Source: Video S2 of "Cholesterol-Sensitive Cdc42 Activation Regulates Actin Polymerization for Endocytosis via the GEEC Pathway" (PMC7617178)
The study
The authors ask how cholesterol, the Rho-family GTPase Cdc42 and actin contribute to a clathrin- and dynamin-independent route of endocytosis that takes up GPI-anchored proteins and fluid. They use uptake assays, electron microscopy and TIRF microscopy, mainly in CHO cells expressing a GPI-anchored folate receptor (FRαTb cells).

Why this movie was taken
It is a two-colour view of Cdc42 and actin at or near the plasma membrane of a living FRαTb cell; no drug treatment is stated. GFP-Cdc42 is green and Cherry-actin is red; overlap of the two appears yellow to orange. The two probes were excited in turn at 37°C under TIRF illumination, which lights only about the 100 nm next to the coverslip. Single merged panel, 1.5 s per frame; the first frame is a text card naming the markers. White circles were added by the authors. No clock is printed. The video legend gives the scale bar as 2 µm, but the related figure says 10 µm, so the scale is uncertain.

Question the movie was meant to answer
How are Cdc42 and actin distributed relative to each other near the cell surface, and how does this change over time?

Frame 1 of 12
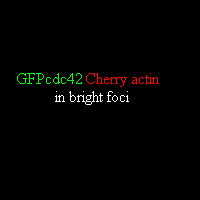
The system is the ventral cell surface of a CHO cell, where the plasma membrane meets the cortical actin just beneath it. Cdc42 is a lipid-anchored GTPase: with GTP bound it sits on the membrane and engages effectors, and the protein GDI can extract it into the cytosol, most readily in its GDP form but also while active (PMC6910828). In many settings active Cdc42 releases N-WASP from autoinhibition, and N-WASP turns on the Arp2/3 complex to nucleate branched actin. For this endocytic route, later work in another cell line found N-WASP dispensable and instead placed the BAR protein IRSp53 between Cdc42 and Arp2/3 (PMC5943408). Such actin could help drive off the tubular carriers that take up GPI-anchored proteins and fluid without clathrin or dynamin. Cholesterol probably matters by organising the membrane on which Cdc42 becomes active.

The movie asks whether GFP-Cdc42 and Cherry-actin gather at the same spots near the membrane, and whether they come and go together. Under TIRF, a gain of signal means recruitment or approach to the membrane, while a loss could mean disassembly, release or inward movement. GFP-Cdc42 reports where the protein is, not whether it carries GTP.

The cell's state cannot be judged yet, because this frame is only a title card. Its words "in bright foci" tell us that the authors chose concentrated spots, so how typical they are of the whole surface remains open.

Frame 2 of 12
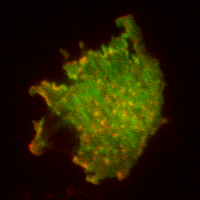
The cell holds Cdc42 over most of its adherent membrane while concentrating actin into discrete cortical spots and along parts of its edge. GFP-Cdc42 forms a nearly continuous sheet, as expected of a lipid-anchored GTPase spread through the membrane, perhaps with some overexpressed protein in the nearby cytosol. Cherry-actin is patchier: foci dot the central and lower footprint, and some have strong signal from both proteins while others are mostly actin.

The overlap fits local Cdc42-driven actin assembly, but with Cdc42 nearly everywhere, any actin patch would overlap it to some degree, and membrane lying closer to the glass would raise both signals. Actin is also enriched at the tips and rims of protrusions, probably lamellipodia or ruffles, so not every shared site need be endocytic. The detached-looking patch beside the cell is probably a protrusion whose connection lies above the TIRF layer. This first view of the cell gives a distribution, with no dynamics yet.

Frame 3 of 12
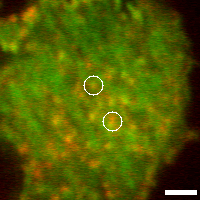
The cell shows no remodelling here, because the close-up shows the same moment as the whole-cell view: the view has moved in twofold, and the fine pattern of both proteins matches. The protrusions have therefore left the field rather than retracted, and the matching foci say nothing yet about how long a focus lasts.

The two circled sites probably differ in stage or composition. The lower holds a compact, actin-rich focus, with its strongest Cdc42 signal not at its centre but beside its lower edge, whereas the upper has only a weak mixed spot barely above its surroundings. The upper could be a site where Cdc42 and actin are starting to assemble, or one that is fading; only later frames can tell. Similar uncircled foci lie nearby, so these are examples from a larger population of about thirty in the central footprint.

With a 2 µm bar the main footprint would be roughly 12 by 20 µm, plausible for a CHO cell; 10 µm would make it implausibly large. The foci would then be about half a micrometre across, too coarse to resolve a single endocytic carrier.

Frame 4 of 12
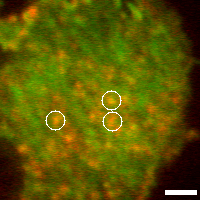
The cortex shows more actin signal across nearly the whole footprint, about 15% above the previous image, while Cdc42 hardly changes. So broad a step in one interval is more likely a change in excitation, or in how much actin the TIRF field reaches, than filament growth everywhere, and GFP bleaching cannot explain a rise in Cherry-actin. Against that shift, the upper of the stacked pair gains actin contrast over its own surroundings, so some filaments may have been added there. The lower focus does not gain on its surroundings, and the left one is steady.

Both newly circled sites were already visible as spots, so neither is newly born. The upper one of the pair and the left one are also richer in Cdc42 than the membrane around them. The lower focus has a Cdc42 level close to that of ordinary membrane, and the Cdc42-rich patch at its lower edge dims. Cdc42 may be released there by GDI or spread in the membrane, but one step cannot show that it leaves as actin builds.

The weak site circled earlier has lost some actin contrast and its circle, which favours fading over the start of assembly, although so faint a spot may have been a fluctuation. The cell outline barely changes, and nothing yet shows a carrier moving inward.

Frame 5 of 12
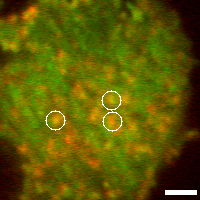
The cell's actin foci now change independently of one another, as expected if each patch of cortex assembles and disassembles filaments on its own schedule. The upper right focus loses much of its actin contrast, while its Cdc42 stays as enriched as before. Membrane drawing inward should have dimmed both proteins, so local filament loss is the likelier reading. Its lower neighbour stays actin-rich, and an uncircled focus just left of this pair broadens and gains some actin.

In the left circled focus, actin is steady while Cdc42 rises modestly and the spot looks more evenly mixed. Cdc42 may be recruited again at an actin patch that is already there, although the step is little larger than the ordinary frame-to-frame variation of Cdc42 on this membrane.

With the overall level of both proteins almost unchanged, these differences cannot come from one shift in excitation. The cell outline holds, so gross loss of adhesion is not the cause. Actin can fall where Cdc42 stays, and Cdc42 can rise where actin stays, so the two proteins are not locked together from one image to the next.

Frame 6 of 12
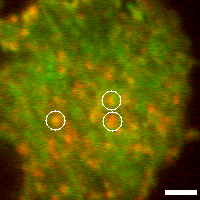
The cell keeps its actin foci in place, and the upper right site regains actin that it had just lost, so its dip was not the end of the patch. Actin returns mainly on one side of that site, next to membrane that is still rich in Cdc42. This fits filaments being rebuilt at a lasting cortical site better than a single burst that ends in departure.

The lower right and left foci look more actin-rich, but their actin contrast over the surroundings rises only within its ordinary variation, while Cdc42 slips a little at both. A change in colour balance there need not mean new filaments. At the lower right site, Cdc42 is again strongest at the lower edge of the actin focus, as it was at first.

Offset signals could mean that actin grows at the border of a Cdc42 patch. The probes were imaged in turn, so slight movement between exposures could also separate them, but the left focus shows no such offset, so a shift of the whole image is not the explanation. No consistent order of Cdc42 before actin has emerged, and no uptake event is visible.

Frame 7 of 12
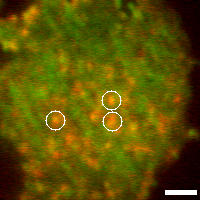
The cell consolidates actin at the upper right circled site: the one-sided signal becomes a compact, better-centred focus and its actin contrast reaches the highest level so far. Arp2/3-driven branching could rebuild filaments this way within seconds, although existing filaments gathering together would look similar. Cdc42 there falls only as much as in the surrounding membrane and stays locally enriched, so Cdc42 has not left as actin gains. The offset between the two proteins also narrows here, which weakens the idea that actin grows only along the border of a Cdc42 patch.

Cdc42 signal drops by about 8% across the membrane in this single interval, after staying level until now. A sudden, general step suggests excitation or TIRF depth rather than release of Cdc42 at particular sites.

The lower right and left foci hold nearly constant actin, so filament assembly and loss probably balance there. An uncircled focus between them becomes more compact and actin-rich. Neighbouring patches therefore still behave separately. All three circled sites persist, so no carrier departure is seen.

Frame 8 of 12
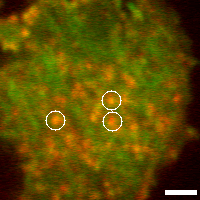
The cell gathers actin into an elongated patch above and right of the circled pair, where only a small spot stood before. It is now nearly a micrometre long if the bar is 2 µm, and its actin contrast rises far more than the usual variation while Cdc42 there hardly changes. Filaments may have been added or neighbouring patches may have joined; either would fit a cortical bundle or patch.

The left circled focus also gains actin. Its Cdc42 holds steady while the membrane around it dims further, so Cdc42 becomes more enriched there, as expected if it stays or is replenished while filaments are added. Membrane settling closer to the glass could also raise both. The upper right and lower right foci keep their actin almost unchanged.

Just left of the pair, the uncircled focus stretches into a short streak with a more mixed signal, but its shape alone does not make it a tubular carrier. All three circled sites persist. That does not exclude endocytic sites, because in another cell line the molecules of this route arrive over about a minute, and actin remains after scission (PMC5943408). Still no order of Cdc42 before actin emerges.

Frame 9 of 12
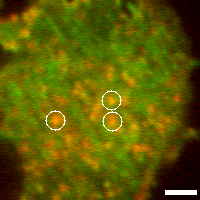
The cell keeps its strongest actin foci while Cdc42 signal rises by almost a fifth across nearly the whole membrane, with actin unchanged. So broad a shift is more likely a change in excitation, or in how much cytosolic GFP-Cdc42 the TIRF field reaches, than Cdc42 recruitment to endocytic sites. The signal returns to its starting level, so bleaching was not the main cause of the two preceding falls.

Against this shift, the left circled focus stays compact and actin-rich, so its filaments are probably maintained or renewed, while its Cdc42 rises less than that of the membrane around it. The lower right focus also holds its actin. The upper right focus becomes more mixed, but so does the surrounding membrane, and its Cdc42 enrichment is the same as before, so Cdc42 has not arrived there specifically.

The streak beside the pair stays in place and gains actin toward its upper end, as expected of a cortical actin patch rather than a departing carrier. The newer elongated patch above and right of the pair gives back some of its actin but remains.

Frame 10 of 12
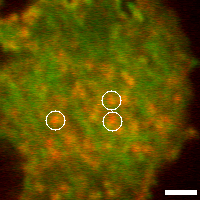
The cell keeps actin at all three circled sites while Cdc42 signal falls by about an eighth across the membrane, reversing the previous rise. So quick and widespread a reversal again points to varying excitation or TIRF depth; synchronous release of Cdc42 by GDI is possible but less likely.

The upper right focus shifts from mixed to actin-rich because it loses Cdc42, not because it gains actin. Its Cdc42 falls further than the surrounding membrane does, so some may really have left the site, through GDI extraction or spread in the membrane, while the filaments stay. The step is only about twice the ordinary frame-to-frame variation, so it may also be noise. The left and lower right foci hold their actin, consistent with maintained or renewed filaments.

Local change in actin shows where neighbours differ: the streak beside the pair loses its upper part, probably as its filaments disassemble or spread, whereas the elongated patch above and right of the pair regains its length and actin contrast. The streak's fading could also be inward movement, but no carrier is seen separating.

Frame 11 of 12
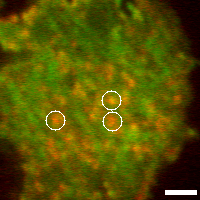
The membrane gathers Cdc42 locally, below and right of the circled pair: a patch that was already mildly enriched becomes larger and clearly richer in Cdc42, with no gain of actin. Membrane settling closer to the glass should raise both proteins, so recruitment or clustering of Cdc42 is the likelier reading. Cdc42 across the whole membrane rises only a few per cent while actin slips, so the local gain is not just the general flicker.

The upper right circled focus becomes compact and mixed again. Cdc42 there returns to the enrichment the site had before the last image, so this is a recovery from a brief dip rather than a new arrival. The actin patch stood there throughout, which fits poorly with a strict Cdc42-then-actin sequence.

The left focus does something different: its actin stays strong, but its Cdc42 has slipped over the last few images until it is only slightly above that of the membrane around it. The lower right focus stays actin-rich. Beside the pair, a compact mixed spot remains at the lower end of the former streak, so only part of that patch disassembled. No carrier is seen leaving.

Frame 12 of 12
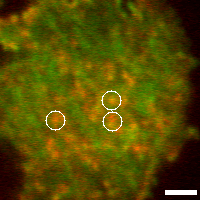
The cell ends the sequence with actin still at all three circled sites, each holding a different mix with Cdc42, although all three have a little less actin contrast than a moment ago. The upper right focus loses actin while its Cdc42 stays enriched, as it has been in every image but one, so Cdc42 is a lasting resident of this site rather than a passing visitor. The lower right focus keeps its actin peak, with Cdc42 again strongest at its lower edge. The left one is slightly more diffuse, and Cdc42 there remains only slightly above its surroundings. The uncircled patch below and right of the pair stays rich in Cdc42, making local enrichment more believable there.

At the stated interval, these three sites have lasted at least 13.5 s, since all were already visible in the first close-up, probably because filament assembly and loss roughly balance there. Cdc42 could sustain that assembly, but co-location cannot show that it does. The movie supports partial overlap at persistent cortical patches; it shows neither a fixed order of Cdc42 and actin nor a carrier forming or leaving.

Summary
Cdc42 is spread over most of the ventral membrane of this CHO cell, while actin gathers into cortical patches and along protrusions (frame 2; the frame 3 close-up shows the same moment). In other systems active Cdc42 drives branched actin through N-WASP and Arp2/3; later work on this endocytic route in another cell line instead implicates IRSp53 and Arp2/3, without N-WASP (PMC5943408).

The three circled sites are visible from frame 3 to frame 12, at least 13.5 s, and keep actin throughout. The upper right site loses actin contrast at frame 5 while its Cdc42 holds, regains actin on one side at frame 6 and is compact by frame 7. The left site peaks in actin at frames 8–9 and is weaker by frame 12. The lower right site keeps almost constant actin. Filament assembly and loss probably nearly balance at these patches. A separate elongated actin patch forms at frame 8. Membrane-wide swings in Cdc42 signal (down at frames 7–8, up at 9, down at 10), and the general actin rise at frame 4, are more likely optical than biological. No carrier visibly forms or departs.

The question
The movie answers the question partly. Cdc42 and actin patterns overlap modestly but more than shifted images would by chance (correlation about 0.4 against about zero). The typical actin focus has only about 10% more Cdc42 than its surroundings. The circled sites differ: the upper right is enriched in Cdc42 in nearly every frame, the left is enriched until about frame 9, and the lower right is close to ordinary membrane, with Cdc42 strongest at its lower edge. Cdc42 also covers membrane with little actin.

Neither protein consistently leads, and their fluctuations are only weakly linked. The sites were selected, the probes were exposed in turn, and there is no endocytic cargo marker. Membrane lying closer to the glass, or leakage between channels, could produce part of the overlap. The movie therefore cannot show that Cdc42 causes the actin assembly or that these foci are endocytic.

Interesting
1. The patch below and right of the circled pair, mildly Cdc42-rich from the first close-up, gains Cdc42 sharply at frame 11 and keeps it at frame 12, without gaining actin. This favours recruitment or clustering over membrane settling closer to the glass. Confidence is fairly high for the step, low for its cause and duration. A Cdc42 activity sensor alongside a neutral membrane marker would test this.

2. An elongated actin patch above and right of the pair, about 0.9 µm long if the bar is 2 µm, forms from a small spot at frame 8, weakens at frame 9 and persists through frames 10–12. It could be a filament bundle, an adhesion or merged patches. Confidence is fairly high for the change, low for its identity. Paxillin and Arp2/3 markers, with Arp2/3 inhibition, could distinguish these.

3. The left circled focus loses Cdc42 enrichment between frames 8 and 11, about 4.5 s, while its actin remains; its actin is lower by frame 12. Cdc42 might leave before filaments are dismantled, but this is one site, noticed afterwards. Confidence is moderate for the decline, low for the order. Following many unselected foci for a minute or more, with labelled GPI-anchored cargo and simultaneous two-channel imaging, would test it.

